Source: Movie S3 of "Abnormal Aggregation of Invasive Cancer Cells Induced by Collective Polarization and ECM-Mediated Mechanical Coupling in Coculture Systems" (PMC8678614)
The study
The authors mix two human breast cancer cell lines on a flat dish, cover them with a layer of Matrigel standing in for extracellular matrix, and ask how the matrix influences the way the two cell types become arranged.

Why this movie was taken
It is part of the basic description of the coculture. Green is GFP-tagged MDA-MB-231 (invasive, highly motile); red is cells stained with a CellTracker orange-red dye, most likely MCF-7 (nonmetastatic, low motility), though the caption does not name the partner line. Cells were mixed 1:1, grown for 18 h in a round PDMS chamber 2 mm across, then the chamber was removed and 100% Matrigel (about 500 µm thick) added. Single panel: confocal 3D imaging shown in the x-y plane, a strip about 0.95 mm (x) by 2.5 mm (y), with axes printed. No drug or antibody is mentioned. The printed clock runs from 0 to 24 hr; the methods give one scan every 30 min.

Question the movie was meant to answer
How, if at all, does the lateral distribution of each cell type change over the first day under Matrigel?

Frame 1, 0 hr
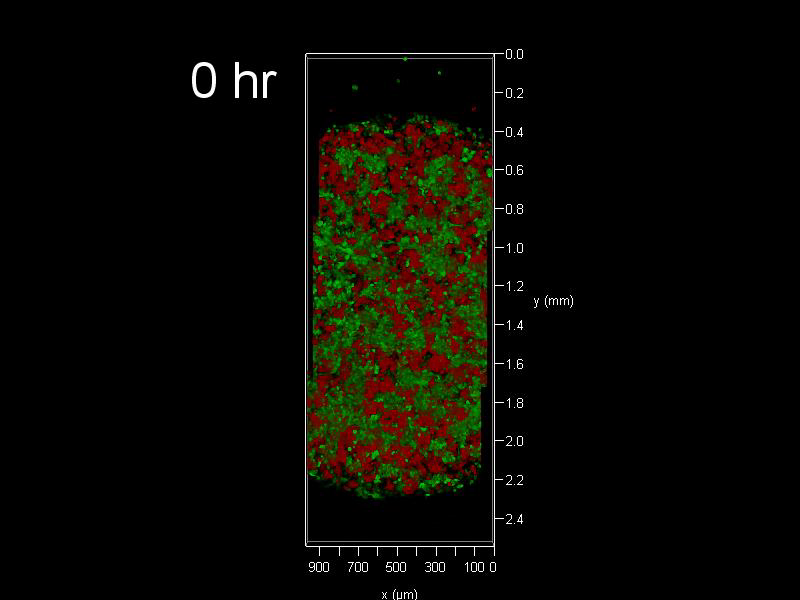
Two breast cancer lines with opposite adhesive habits share one crowded sheet, freshly covered by Matrigel, a basement-membrane gel rich in laminin and collagen IV. From other work, MDA-MB-231 cells are mesenchymal: they lack E-cadherin, hold neighbours weakly and crawl using integrins, actin and, in gels, matrix proteases. The dye-labelled partner, probably MCF-7, is epithelial: E-cadherin junctions bind it into cohesive, slow islands. The gel gives both a new adhesive surface above and around the sheet, so the experiment asks whether differences in motility, cell-cell adhesion and matrix adhesion will re-sort them laterally.

At 0 hr the lines are intermixed throughout the disc. GFP-positive and dyed cells form interlocking patches, from roughly single-cell size to over 100 µm, with neither line owning the centre or the edge. This patchiness may reflect chance seeding plus like-with-like clustering during the 18 h before gel was added. The sheet ends abruptly about 1.95 mm apart, close to the 2 mm chamber, so the population has barely spread. Only these two curved ends are true borders, as the long sides are cut by the imaged field. GFP-positive cells dot both rims, and a few isolated cells or fragments lie beyond one.

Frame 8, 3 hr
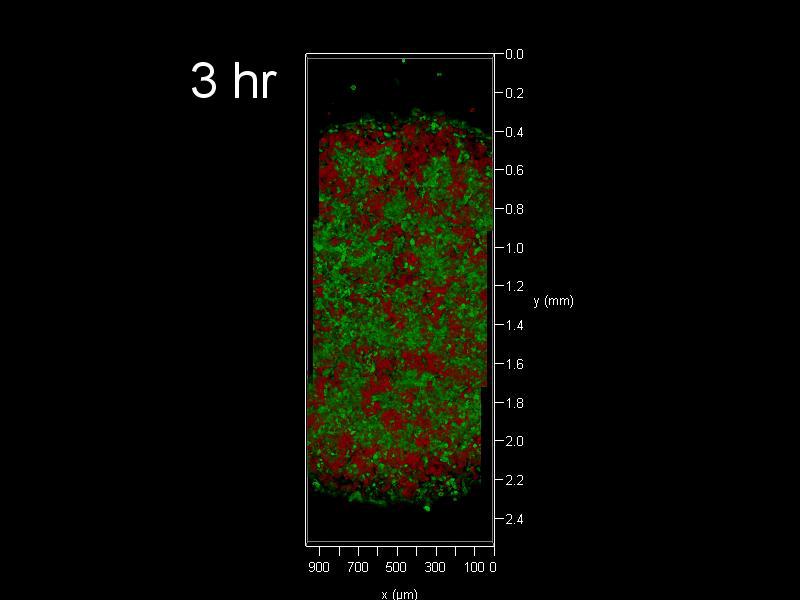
The GFP-positive MDA-MB-231 cells respond first. They spread through the sheet and start to leave its rim, while the dyed partner cells largely stay put. In the interior, many compact GFP-bright cells give way to a finer, more continuous GFP mesh, dark gaps close, and dyed patches look smaller and more broken up. The area where GFP dominates grows from about 49% to 59%, fastest in the first hour. Several dyed patches can still be recognised in place, so wholesale re-sorting has not occurred. Probably the MDA-MB-231 cells are using integrin contacts with the new gel to flatten, crawl between neighbours, or climb over them. This x-y view cannot separate overlying from displacement, but a side view of a similar coculture from the same study shows MDA-MB-231 cells lying above dyed cells at this stage, which favours overlying. Dye fading could exaggerate the partner's loss.

At both true borders GFP-positive cells edge outward by tens of micrometres. One at the far rim leads by roughly 70 µm, about 20 µm per hour, plausible for single-cell crawling. Dyed cells remain just behind, consistent with cohesive, slow islands.

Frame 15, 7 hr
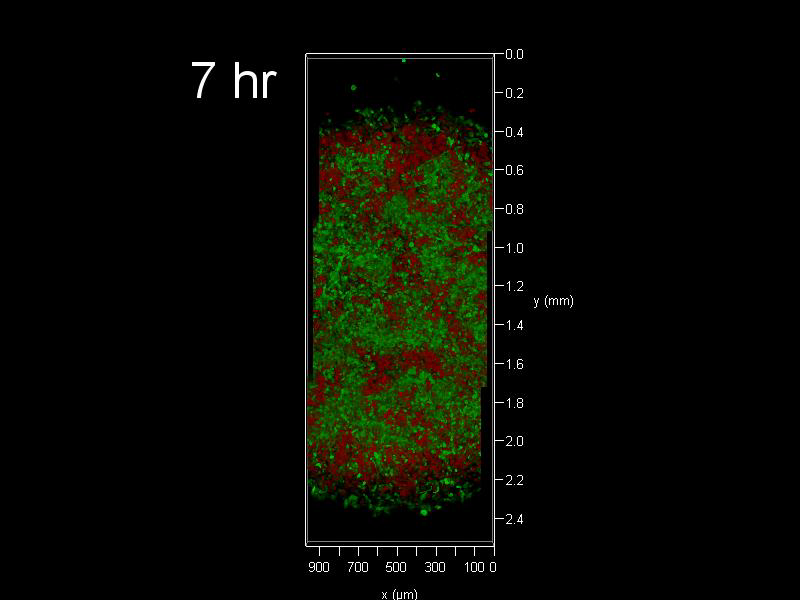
The MDA-MB-231 cells are turning the rim into a loose zone almost entirely their own, the clearest lateral sorting so far. At both true borders the GFP-positive front advances roughly 30–60 µm, about 10–15 µm per hour, and dark gaps separate its cells, as expected if they crawl individually with weak cell-cell adhesion. The dyed edge barely moves, so the fringe widens through GFP-cell exit. Isolated GFP-positive cells beyond the sheet stay put, arguing against stage drift. The earlier far-rim leader gains only about 20–25 µm and neighbours catch up, so its earlier pace was not sustained.

Inside, change is gradual. Several dyed patches near the centre and behind the rims persist, while others toward the far end become smaller and more broken up by GFP-positive cells. Cohesive partner islands, probably held by E-cadherin, may resist invasion where they are larger, though overlying GFP-positive cells or dye fading could give the same appearance.

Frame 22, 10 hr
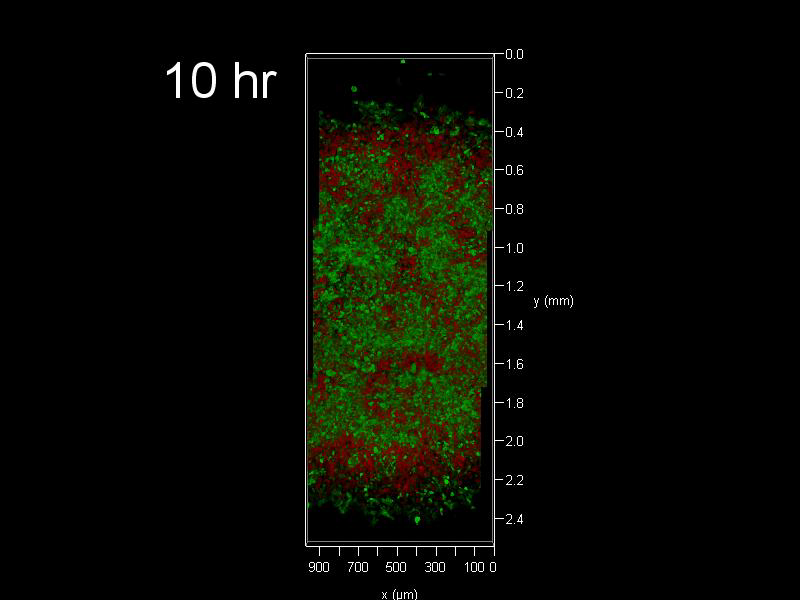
The MDA-MB-231 cells keep emigrating at the rim, while the interior begins to contract the other way. The sheet is settling into zones: a loose GFP-positive fringe, a band rich in dyed partner cells just behind it, and a mostly GFP-positive interior. At both true borders the GFP front gains roughly 15–40 µm, at much the same pace as before. The bright leading cell at the far rim moves out about 40 µm, again ahead of its neighbours. The dyed edge hardly advances, so partner cells are not being pulled along, consistent with weak adhesion between the two lines.

Inside, the cell pattern at both ends of the sheet starts drifting toward the centre at about 2–4 µm per hour, dyed and GFP-positive cells together, and the GFP-rich interior's margin draws back roughly 45 µm at the far end but only about 15 µm at the near end. Opposite drift at the two ends means convergence, not stage drift; actomyosin tension across the crowded sheet is a probable cause. Emigration outward and withdrawal inward together would leave the dyed band behind the far rim more continuous, as it now looks. The large dyed island toward the far end narrows, and GFP-positive cells that bordered it now indent it, so invasion, overlying cells and dye fading all remain possible there.

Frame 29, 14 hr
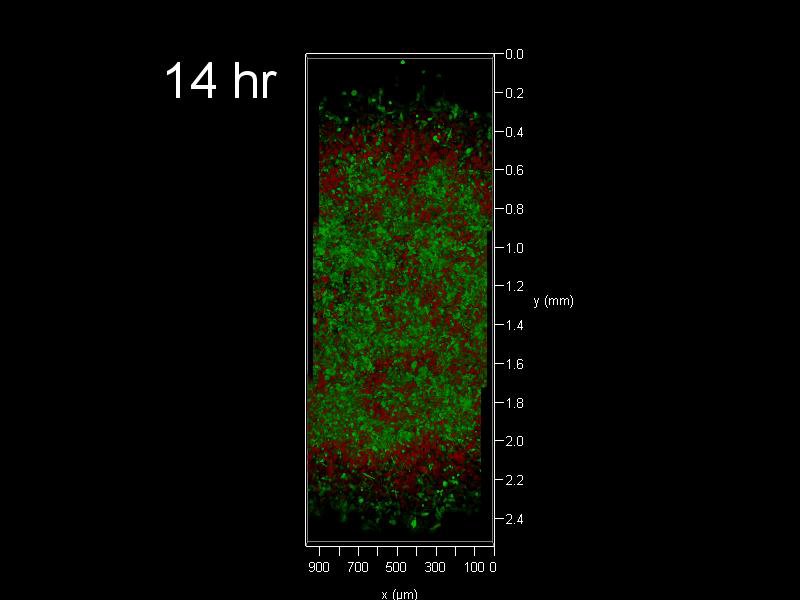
The MDA-MB-231 cells now disperse through the rim while the sheet behind them keeps contracting. At the near rim the GFP-positive front gains roughly 50 µm, reaching an isolated cell that had sat ahead of it and has itself begun to drift about 10 µm toward the sheet. Many fringe cells lengthen into spindles, several pointing outward, and wider gaps separate them, as expected for single mesenchymal cells crawling with weak contacts. At the far rim the leading position advances only about 30–35 µm.

The GFP-rich interior withdraws about 45 µm at the near end and 15 µm at the far end, and cells just inside each margin move centreward at about 2–5 µm per hour, dyed and GFP-positive alike. This widens the dyed bands from their inner side. At the far band a GFP-rich bulge lags in the middle of the margin while its flanks recede. The dyed outer edge is nearly fixed: ragged at the far rim, where it creeps out perhaps 10–20 µm, and unchanged at the near rim. Since the interior is moving inward, it cannot be pushing the partner cells out; any advance is more likely their own spreading into vacated space.

Inside, the large dyed island toward the far end breaks up further, but a neighbouring dyed patch persists and looks more distinct. Uniform dye fading alone would not explain this unevenness, which favours local rearrangement or overlying cells.

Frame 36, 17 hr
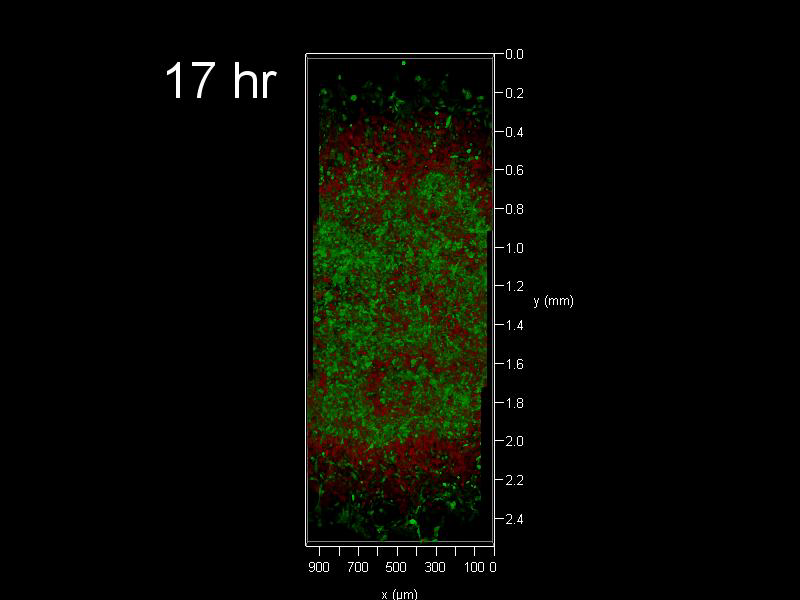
The coculture is now moving in two directions at once: MDA-MB-231 cells at the rim still travel outward, while those behind them are drawn back toward a contracting core. The GFP-rich core's margin recedes about 40 µm at each end, roughly 12 µm per hour, and inward speed rises from almost nothing at the middle of the sheet to about 7–9 µm per hour near the margins. Such graded convergence, shared by dyed and GFP-positive cells, points to contraction of the whole mass, probably by actomyosin.

Within the dyed bands the two lines separate in motion. GFP-positive cells there move inward at about 9–11 µm per hour, whereas dyed cells follow at 4–6 µm per hour next to the core and at only 1–2 µm per hour toward the rim. The outer partner cells may hold the dish more firmly, letting GFP-positive cells slide past or over them. The dyed outer edge meanwhile spreads about 15–25 µm, locally up to 40, consistent with a fairly cohesive sheet.

The near-rim GFP-positive front gains about 50–70 µm; the far one gains about 30 µm as some cells reach the limit of the imaged volume, so its advance is underestimated. The isolated cell beyond the near rim moves about 30 µm toward the sheet, perhaps carried by gel under tension, though it could be crawling. Interior dyed patches largely persist.

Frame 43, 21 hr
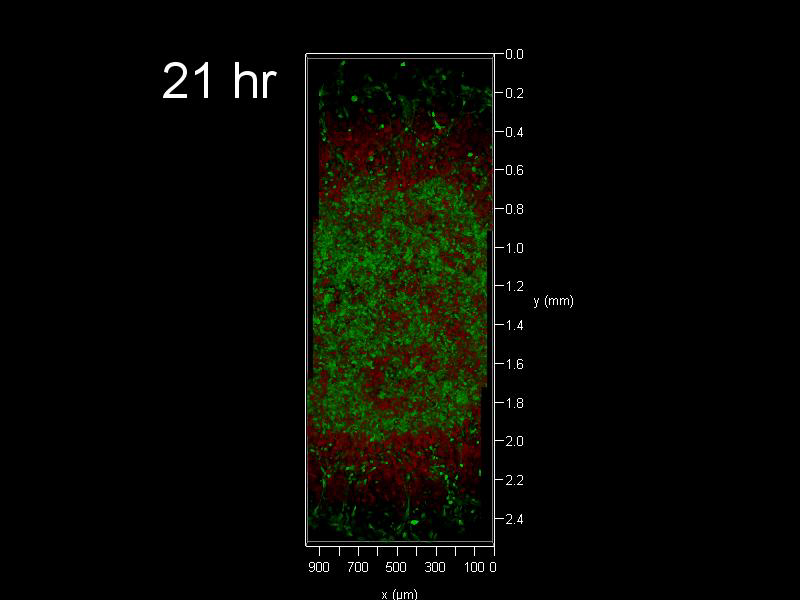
The GFP-rich core keeps contracting, and the dyed partner bands widen mainly because it withdraws from them. The core's margin recedes another 35–45 µm at each end. Patterns inside it converge from both ends, GFP-positive cells just inside the margins at about 8–10 µm per hour and dyed cells at 5–8, so bulk compaction explains most of the retreat rather than loss or covering of marginal cells alone. The dyed outer edge gains only about 10–20 µm, and dark gaps within the bands fill. GFP-positive cells lying in the bands still stream inward at up to 10–13 µm per hour past slower dyed cells, which almost stand still toward the rim.

The fringe GFP-positive cells line up into thin radial strands running from the dyed band into the gel, probably following matrix aligned by the core's pull or paths opened by earlier cells. The bright far-rim leader stretches along this axis, then shortens and rounds with little net advance, so strands need not mean faster escape. Many fringe cells sit at the imaging limit. Inside, the C-shaped dyed patch toward the far end persists and is carried toward the centre with its neighbours, showing that cohesive islands remain trapped within the contracting mass.

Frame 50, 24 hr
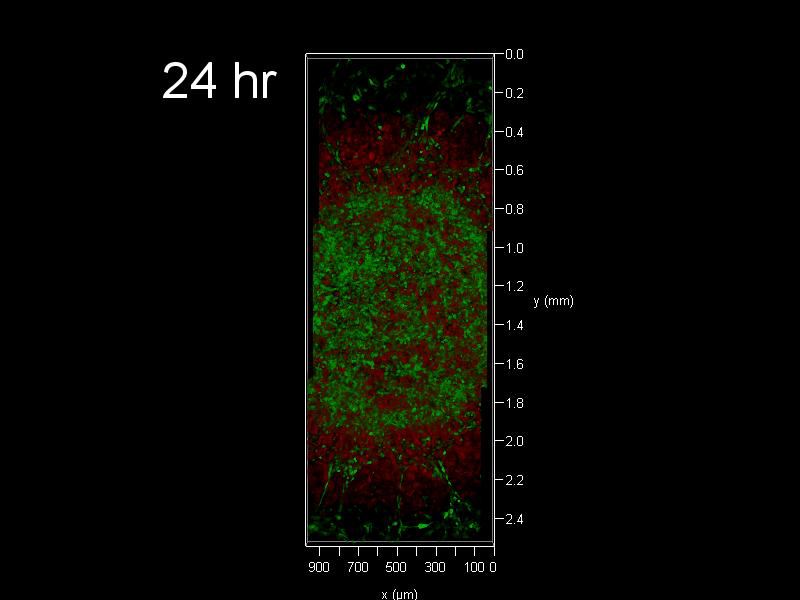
The MDA-MB-231 cells in the fringe are now organising into a few long multicellular strands, as the core goes on contracting behind them and the outer partner band is left clearer of single GFP-positive cells. At both borders, scattered rounded cells give way to thicker strands that span the outer half of the dyed band and run into the fringe, some joined by arcs within the band. The cells probably follow shared tracks of remodelled or tensed matrix, though weak cell-cell contacts may help. The former far-rim leader elongates sideways rather than outward, so alignment is not uniformly radial.

The GFP-rich core's edge recedes another 30–40 µm at each end, while the dyed outer edge gains at most about 15 µm. A dyed patch just inside the near core margin moves roughly 20 µm toward the centre, along with GFP-positive cells around it, which favours bulk contraction over loss or covering of cells at the margin.

After 24 h, the mixed disc has become a smaller GFP-rich core with persistent dyed islands, a dyed band and a GFP-positive fringe: strong sorting at the borders, incomplete inside.

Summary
Two breast cancer lines that differ in motility and cohesion re-sort through opposite movements at the sheet's free edges. At 0 hr, GFP-positive MDA-MB-231 cells and dyed cells, probably MCF-7, are intermixed throughout. By 3 hr, MDA-MB-231 cells spread into a finer mesh inside and begin leaving the rim, then emigrate as separate, increasingly spindle-shaped cells at roughly 10–15 µm per hour. From about 7–10 hr the interior starts to contract, and from 14 hr the GFP-rich core's margins recede at about 10–12 µm per hour, drawing in GFP-positive cells that lay in the border zone. Dyed cells near the rim hold their place or spread slightly, so a dyed band is exposed between core and fringe. By 24 hr fringe cells have joined into strands spanning the band's outer half. The likely basis is integrin-dependent crawling at the rim combined with actomyosin contraction inside, with partner cells better anchored or held by E-cadherin; MDA-MB-231 cells lack classical cadherins [PMC2656544]. None of these molecules is reported here.

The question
Both distributions change. The mixed disc becomes a GFP-rich core with dyed islands, a dyed band about 370 µm wide at each end, and a GFP-positive fringe. MDA-MB-231 cells therefore occupy both centre and outside, with a depleted zone between. The core shortens from about 1.6 to 1.25 mm, whereas the dyed outer edge moves out only about 35–70 µm. GFP-positive cells reach the imaging limits, so their spread is underestimated. The study's companion recordings agree: a whole-dish view shows the GFP-rich mass shrinking for 60 hr, and a side view shows it withdrawing above a low dyed layer. Without a gel-free control, the movie cannot attribute sorting to the matrix. Dyed cells become less visible in the core until about 14 hr, by overlying cells, dilution or fading, and slightly more visible afterward.

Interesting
First, the core contracts as a body. Inward speed grows from the middle of the sheet toward its margins, and dyed islands move with their neighbours, which accounts for most of the margin's retreat. The contraction is clear, its force generator a guess. Myosin inhibition, or laser cutting across the margin, would test it.

Second, the two lines slide past each other in the dyed band: after 14 hr GFP-positive cells there move inward at about 10 µm per hour while dyed cells toward the rim hardly move. In other cell aggregates, outward crawling on the substrate coexists with inward contractile flow above it [PMC11285874], and a similar division may operate here. The difference in motion is clear, its cause uncertain. Depth sections with tracked nuclei, and blocking partner-cell adhesion, would test it.

Third, scattered MDA-MB-231 cells become multicellular strands by 24 hr, and an isolated cell beyond the near rim moves about 50 µm toward the sheet between 10 and 18 hr. Both would fit gel pulled taut by the contracting core, though that cell could have crawled. The strands are clear, the mechanism a guess. Fluorescent laminin or embedded beads, with myosin or protease inhibitors, would test it.

